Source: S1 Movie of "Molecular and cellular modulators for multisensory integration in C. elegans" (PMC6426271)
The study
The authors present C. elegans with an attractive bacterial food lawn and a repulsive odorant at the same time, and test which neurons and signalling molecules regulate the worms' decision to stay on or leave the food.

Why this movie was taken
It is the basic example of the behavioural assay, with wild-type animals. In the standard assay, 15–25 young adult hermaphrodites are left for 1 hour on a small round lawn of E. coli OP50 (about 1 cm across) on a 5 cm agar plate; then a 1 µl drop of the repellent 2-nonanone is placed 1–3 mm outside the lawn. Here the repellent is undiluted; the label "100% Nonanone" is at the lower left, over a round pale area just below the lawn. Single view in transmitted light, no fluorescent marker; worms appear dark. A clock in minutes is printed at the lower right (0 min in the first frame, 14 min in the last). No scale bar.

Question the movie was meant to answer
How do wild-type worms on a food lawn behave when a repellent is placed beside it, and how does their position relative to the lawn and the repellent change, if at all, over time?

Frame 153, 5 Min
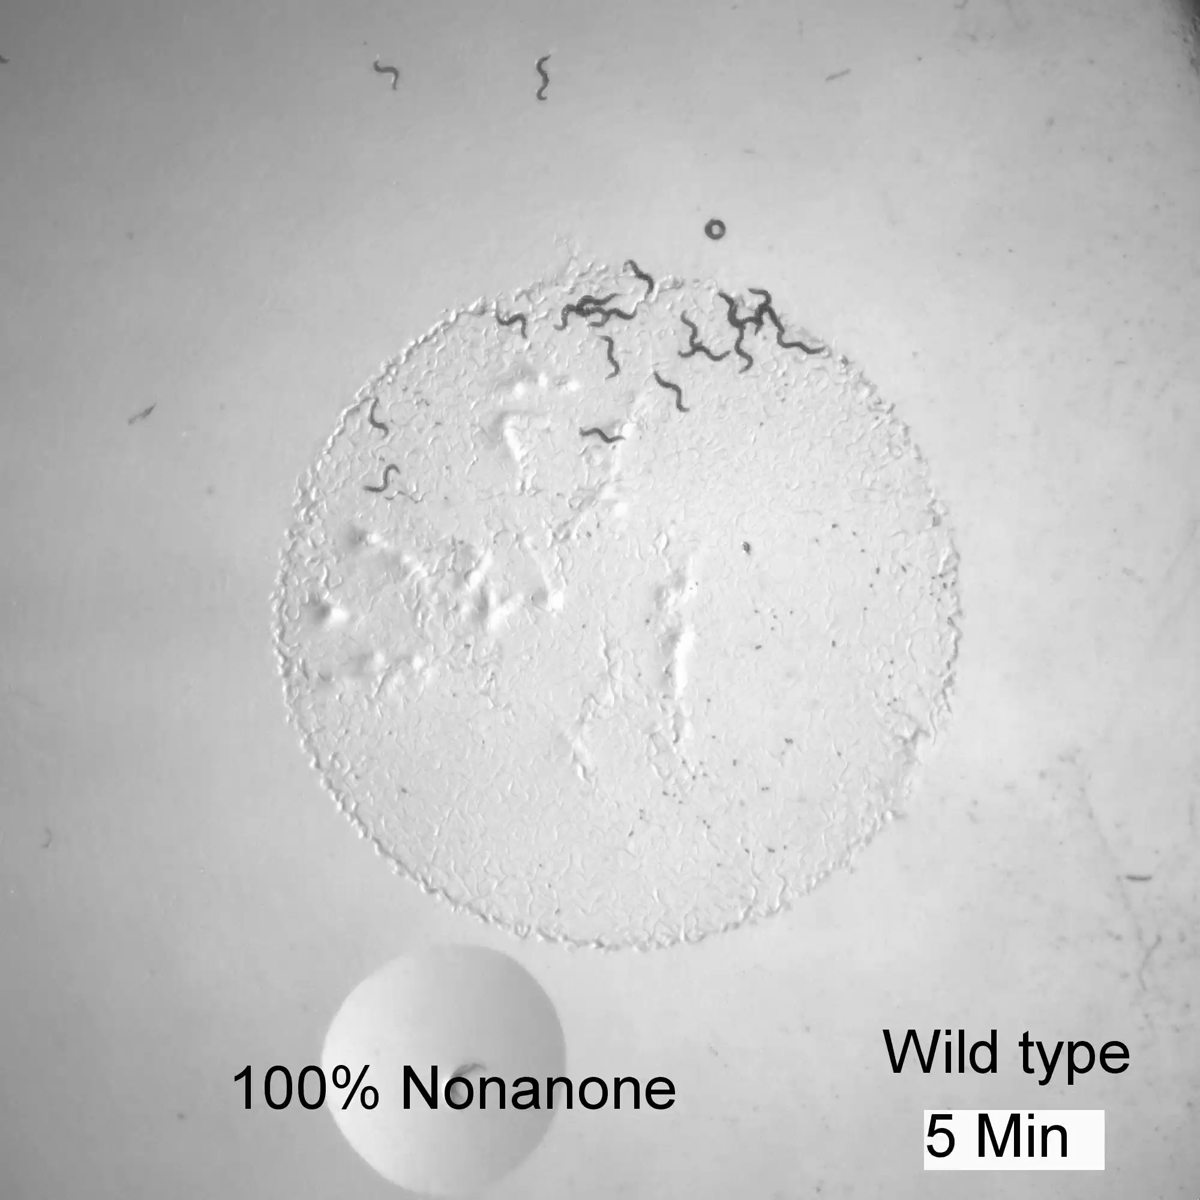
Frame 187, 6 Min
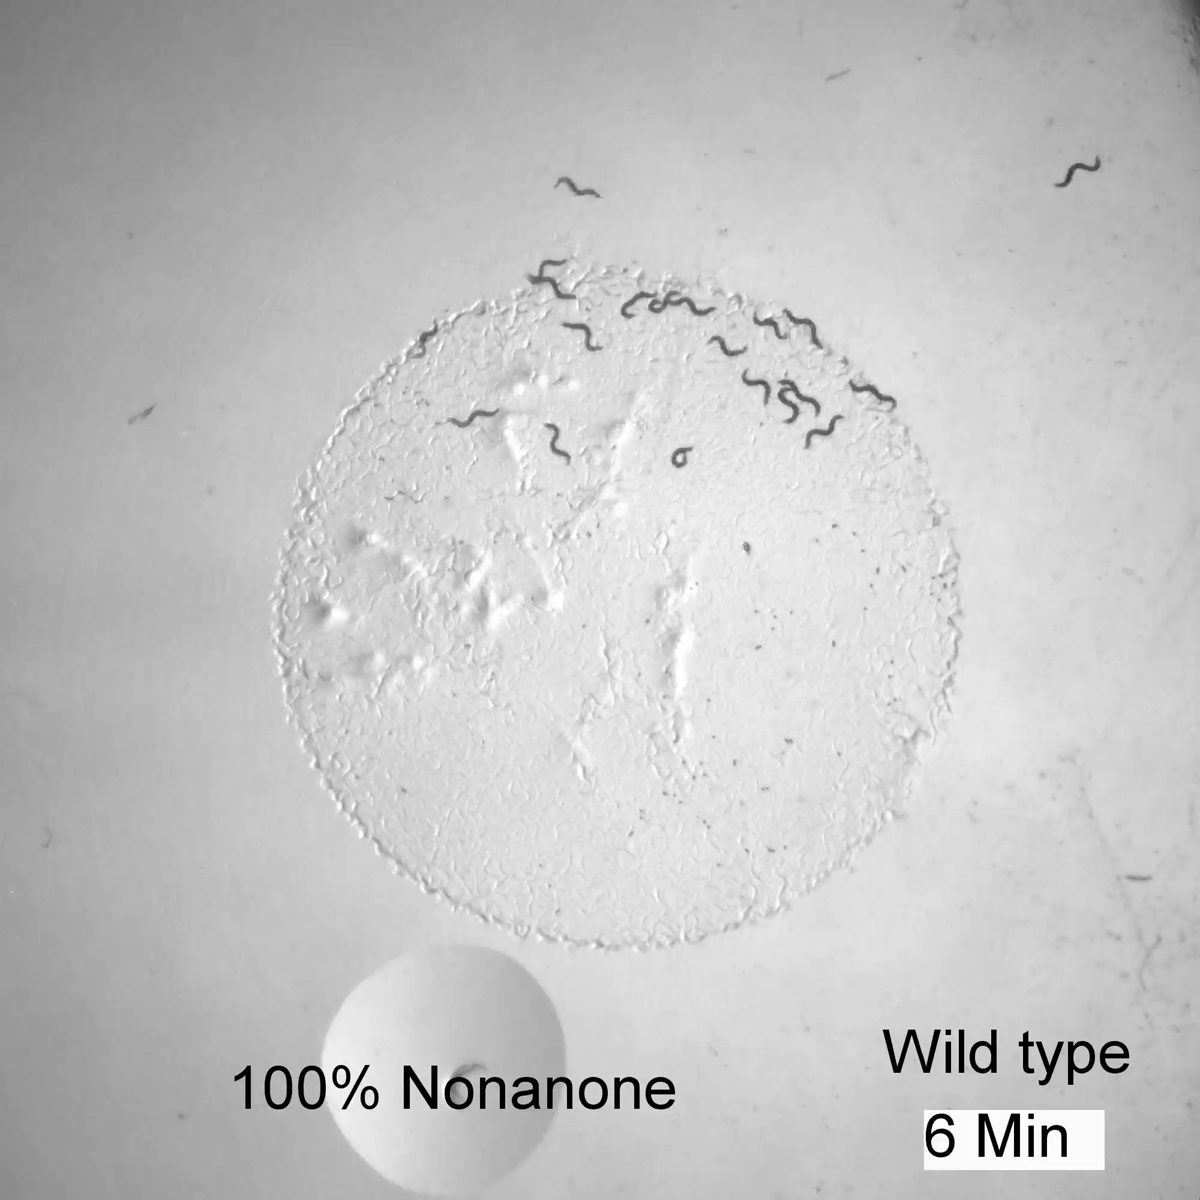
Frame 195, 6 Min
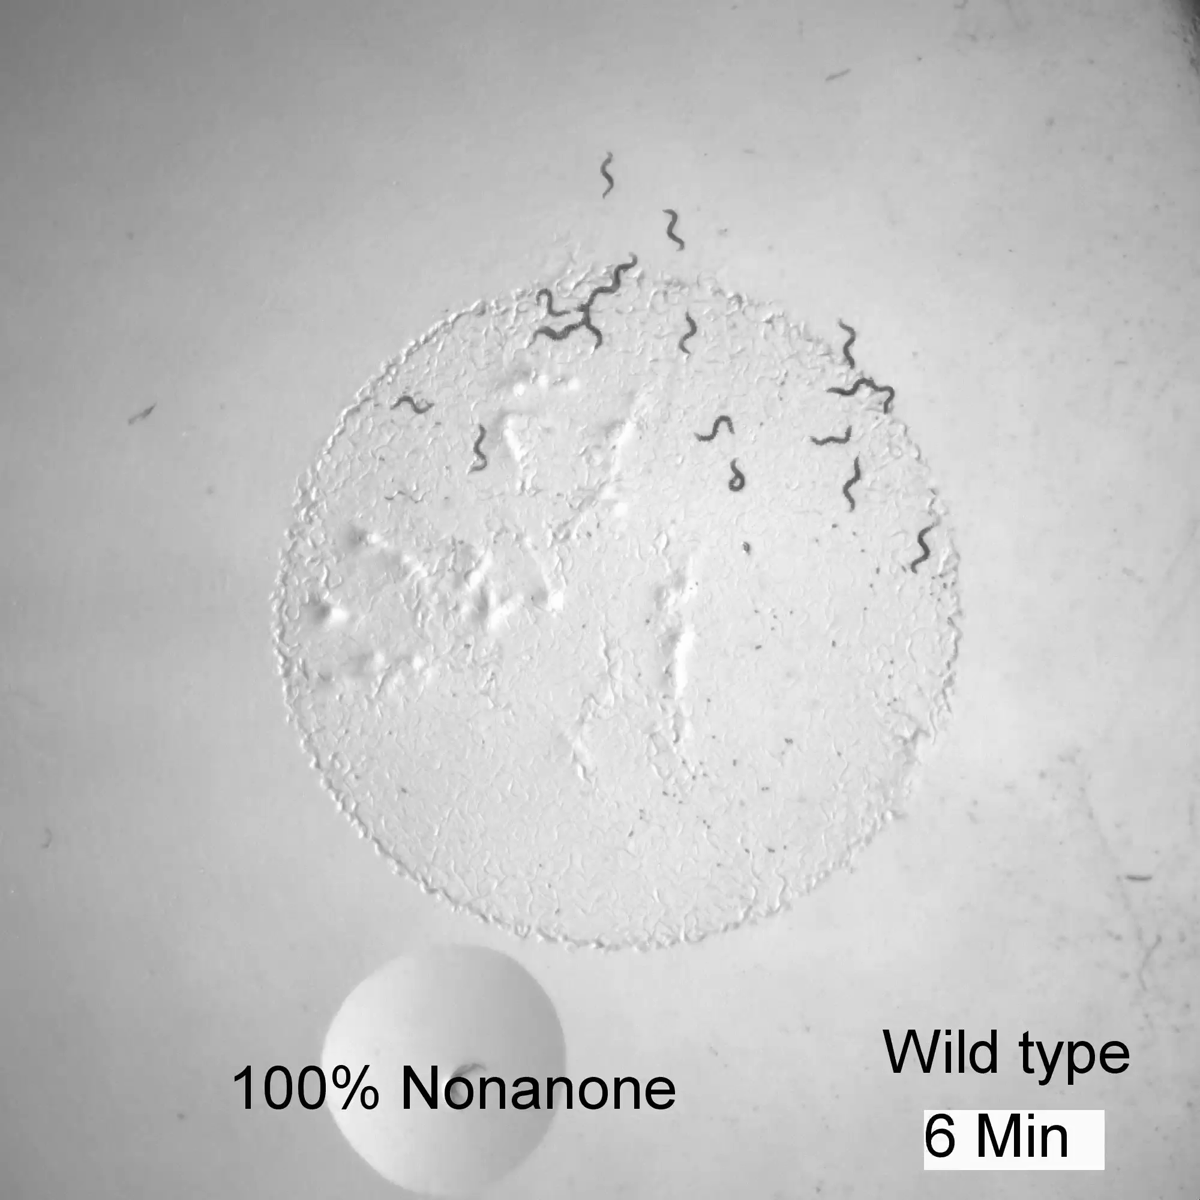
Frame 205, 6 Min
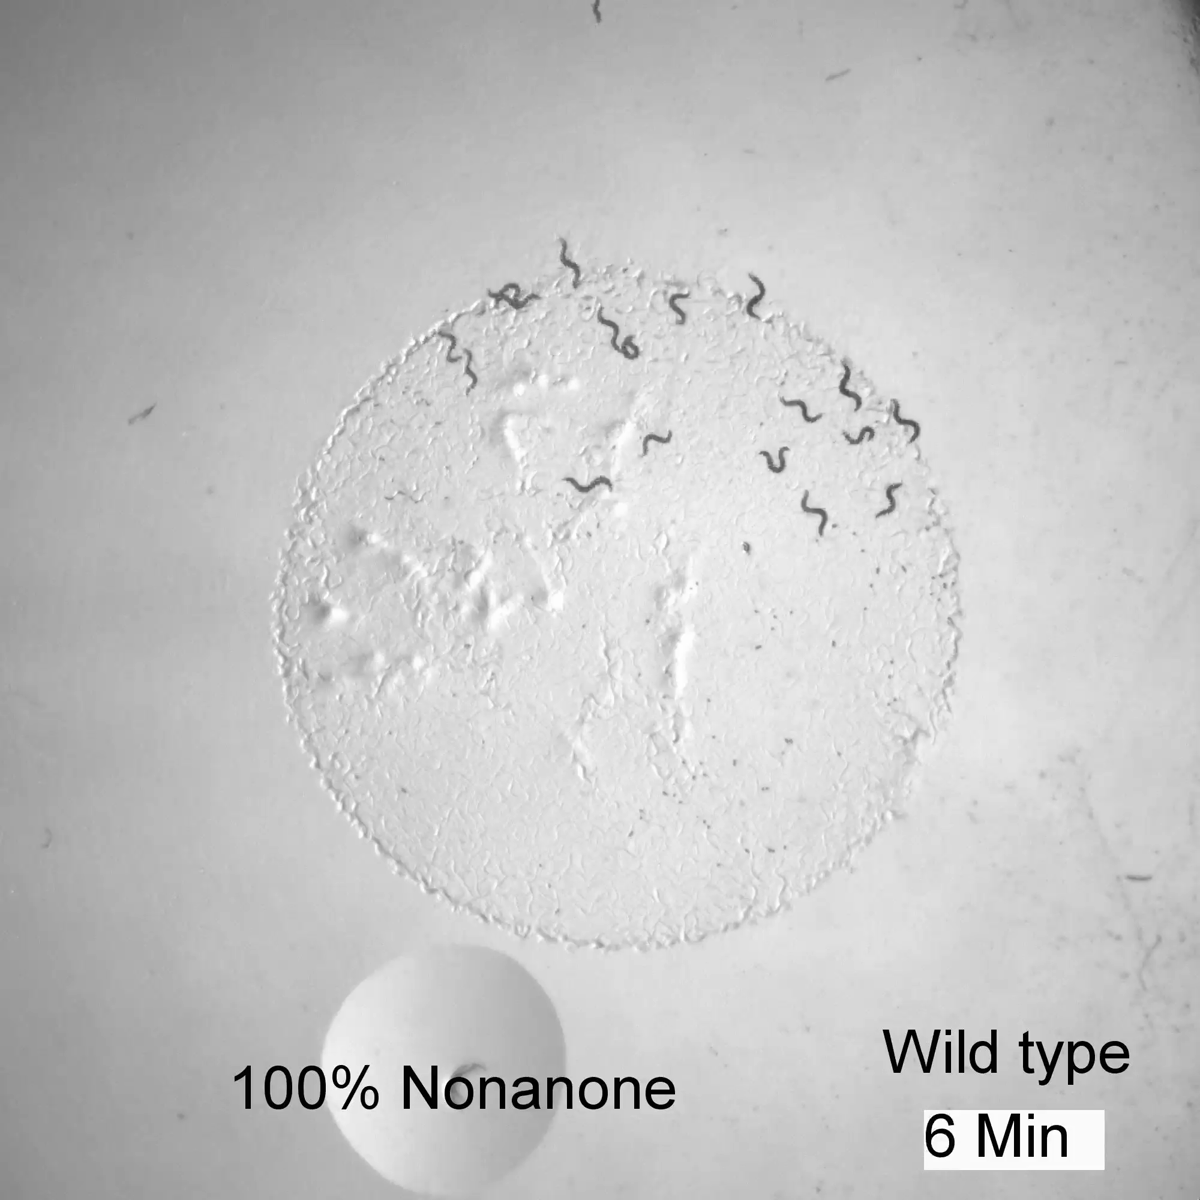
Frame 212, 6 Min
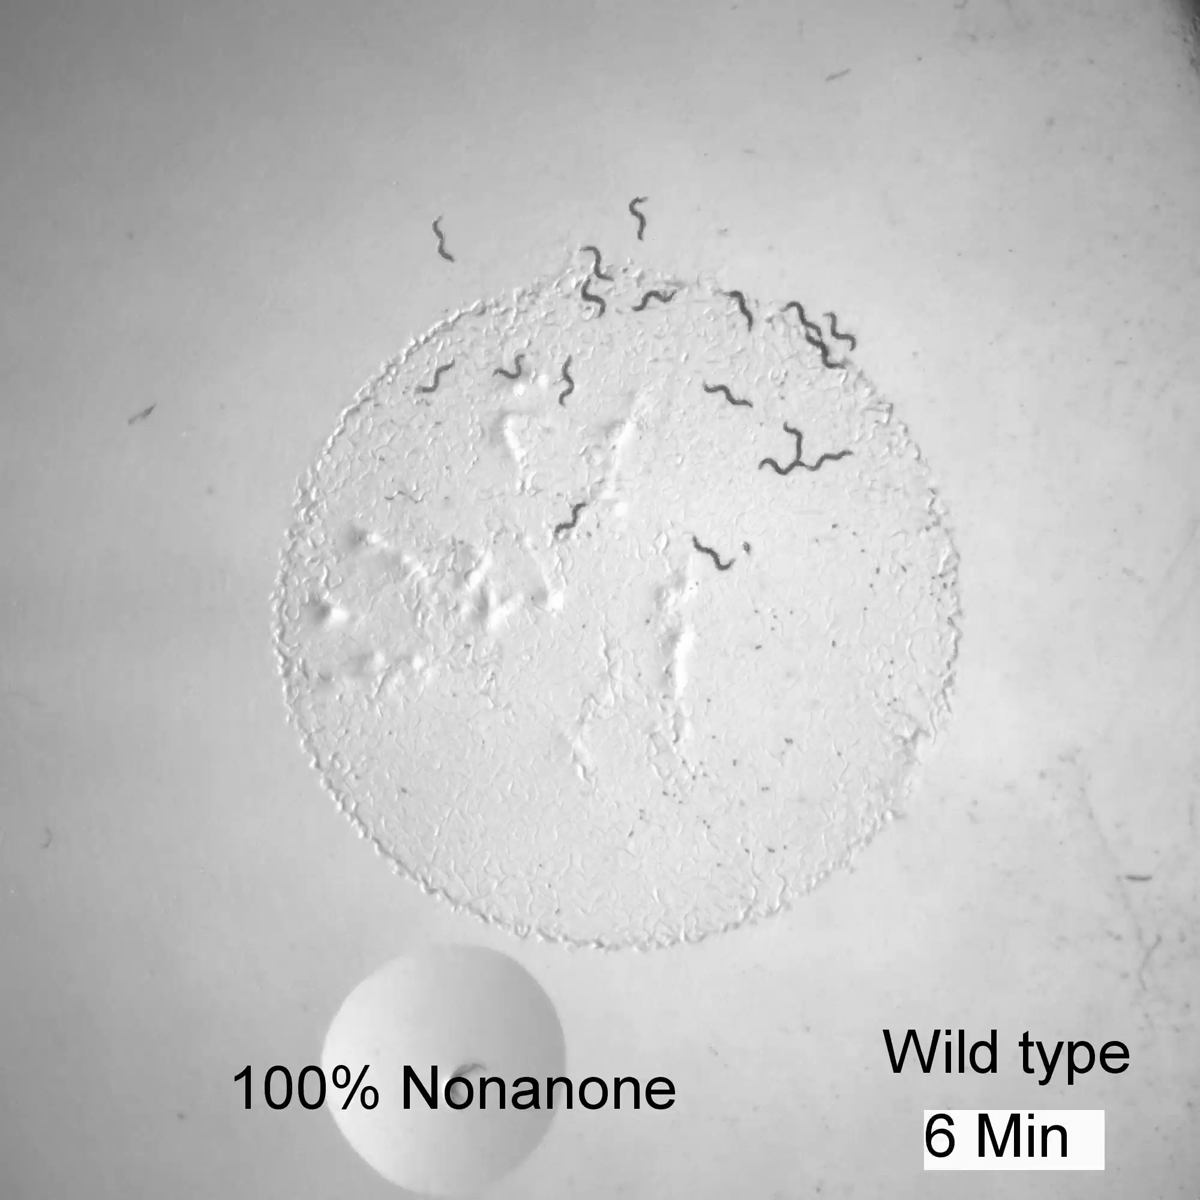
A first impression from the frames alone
Inward dispersal and outward leaving begin together near 6 min, like a switch to roaming rather than stronger directed avoidance. Seen: at frame 180 most worms form a compact band along the far rim. By frames 193-231 the same group is loosened and scattered down the farther flank and inward to about mid-lawn, so some worms move toward the drop. In the same minute or so, rim crossings and runs off the field become frequent. Known: on food, C. elegans leaves lawns mainly while roaming. Inference: prolonged odour may raise arousal or roaming, so worms wander in all directions. Those at the rim are then lost, while those going inward are turned back by odour. Leaving would follow from a state change, not only from stronger repulsion. The notes describe the inward forays and the departures but do not link their timing.

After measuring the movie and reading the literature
Worms spread inward as lasting departures begin
On one plate, about six minutes after a repellent was put beside their food, worms packed at the far edge loosened over the far half of the food as lasting departures began, but they were not speeding up then, and worms already off the food had begun to head away instead of coming back.

Tests the claim most needs, a drop-free plate and replicate 2-nonanone plates, do not exist here. What follows is one event on one plate.

The first reader saw worms crowded at the far rim loosen inward as leaving began, about six minutes after 2-nonanone was placed. That is real. The number well inside the lawn rose from about 1.3 at 5.7 min to 5.5 at 7.0 min while the rim band halved, visible by eye, without drift or splices. Worms on the lawn stayed near 18 until then and were lost at 13-23% per minute in minutes 7-10. Fitted onsets overlap.

The link is looser than the title. Earlier inward forays brought no net loss, and a shift test is not significant at zero lag (0.097); 0.009 at a 30-s lag was found after looking. In the benzaldehyde movie, 0 of 1, worms leave from a tight rim band.

A switch to roaming at six minutes is not supported. Roaming worms move faster and straighter. Isolated on-lawn worms were slow at first (3.8 px/s), already fast before six minutes (9.9, only 8 tracks), and no faster during the event (9.4, 8.1, 8.0); sharp turns did not fall. A clump-tolerant motion measure rose slightly at six minutes but peaked at 2.5-3 min, and unclumping raises it. Earlier arousal remains possible.

I first favoured fading avoidance. My test went against it: worms away from the rim drifted from the drop early (bias 0.49), but this was already 0.15 before the event and 0.07 during it, with overlapping intervals. The clearer change is off the food. Before six minutes 5 of 9 off-lawn track fragments headed outward; afterwards 18 of 19 did. Exits from the field went from 6 against 5 entries to 15 against 2 (p=0.076). So leaving may become lasting because excursions stop ending in return. That also leaves room for stronger directed avoidance off food, which the first reader discounted. Fragments are not independent worms, and some early ones were strays.

Odour still limits where worms go: the near half of the lawn stays almost empty. Why return fails, through odour, food or internal state, is untested.

The paper reports leaving after a few minutes and describes dispersal only for 10% repellent. Its figures give the percentage outside at set times, not interior position, speed or returns. Roaming-linked leaving without a repellent is known (PMC10752585). What remains is a modest, single-plate description.

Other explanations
1. Switch to roaming at ~6 min (about 10%): speed did not rise and turns >90 deg did not fall (0.08 [0.02-0.22], then 0.21, 0.26, 0.20). For it: the clump-tolerant motion measure rose 0.21 to 0.26-0.27, but its peak was 0.31 at 2.5-3 min and unclumping raises it.
2. Early arousal by 3-5 min, then probabilistic leaving (about 20%): speed rise is early and PMC10752585 links roaming to leaving; few separable worms early, no pre-exit baseline.
3. Ordinary fluctuation coinciding with leaving (about 20%): zero-lag shift test 0.097, one plate.
4. Vapour spreading or adaptation weakening the push at 6 min: no step in on-lawn bias, and off-lawn worms head away MORE; about 5%.
5. Inward dispersal needed for leaving: S2 argues against it, with another repellent.
6. Artefact (<3%): visible by eye, no splice in the window.
Slowing after 8 min also affects off-lawn worms (10.9 to 7.4 px/s); cause untested.

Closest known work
Nearest: PMC6426271 (opened; source). Same assay; leaving after a few minutes at 100%, dispersal described for 10%. Left as new: on this one plate, dispersal and lasting departure begin together at 100%, after a speed rise, as off-lawn worms stop returning.
PMC10752585 (opened, passages): leaving emerges from roaming; 80% of leaving events in roaming; acceleration ~30 s before; off-food excursions typically 1-2 min before re-entry. Differs: no repellent drop in passages read; no group speed change found here at 6 min.
PMC9375158 (opened, passages): same assay, males reach far edge but leave late; no dispersal or speed in passages read.
PMC7704264 (opened, passages): species differ in how long they stay at the far edge; no inward dispersal in passages read.
PMC10077061, PMC8660023: abstracts only.

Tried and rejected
My first explanation (outward bias weakens at 6 min) was tested in a check and not supported. Pooled per-minute speed had few early tracks; redone with track bootstrap. Interior fraction rejected in favour of numbers. First S2 segmentation failed at 13-15 min; redone with local background. Pre-departure acceleration not testable: most leavers tracked 2-20 frames before exit. Field-edge exit/entry contrast not significant. First background calculation ran out of memory.

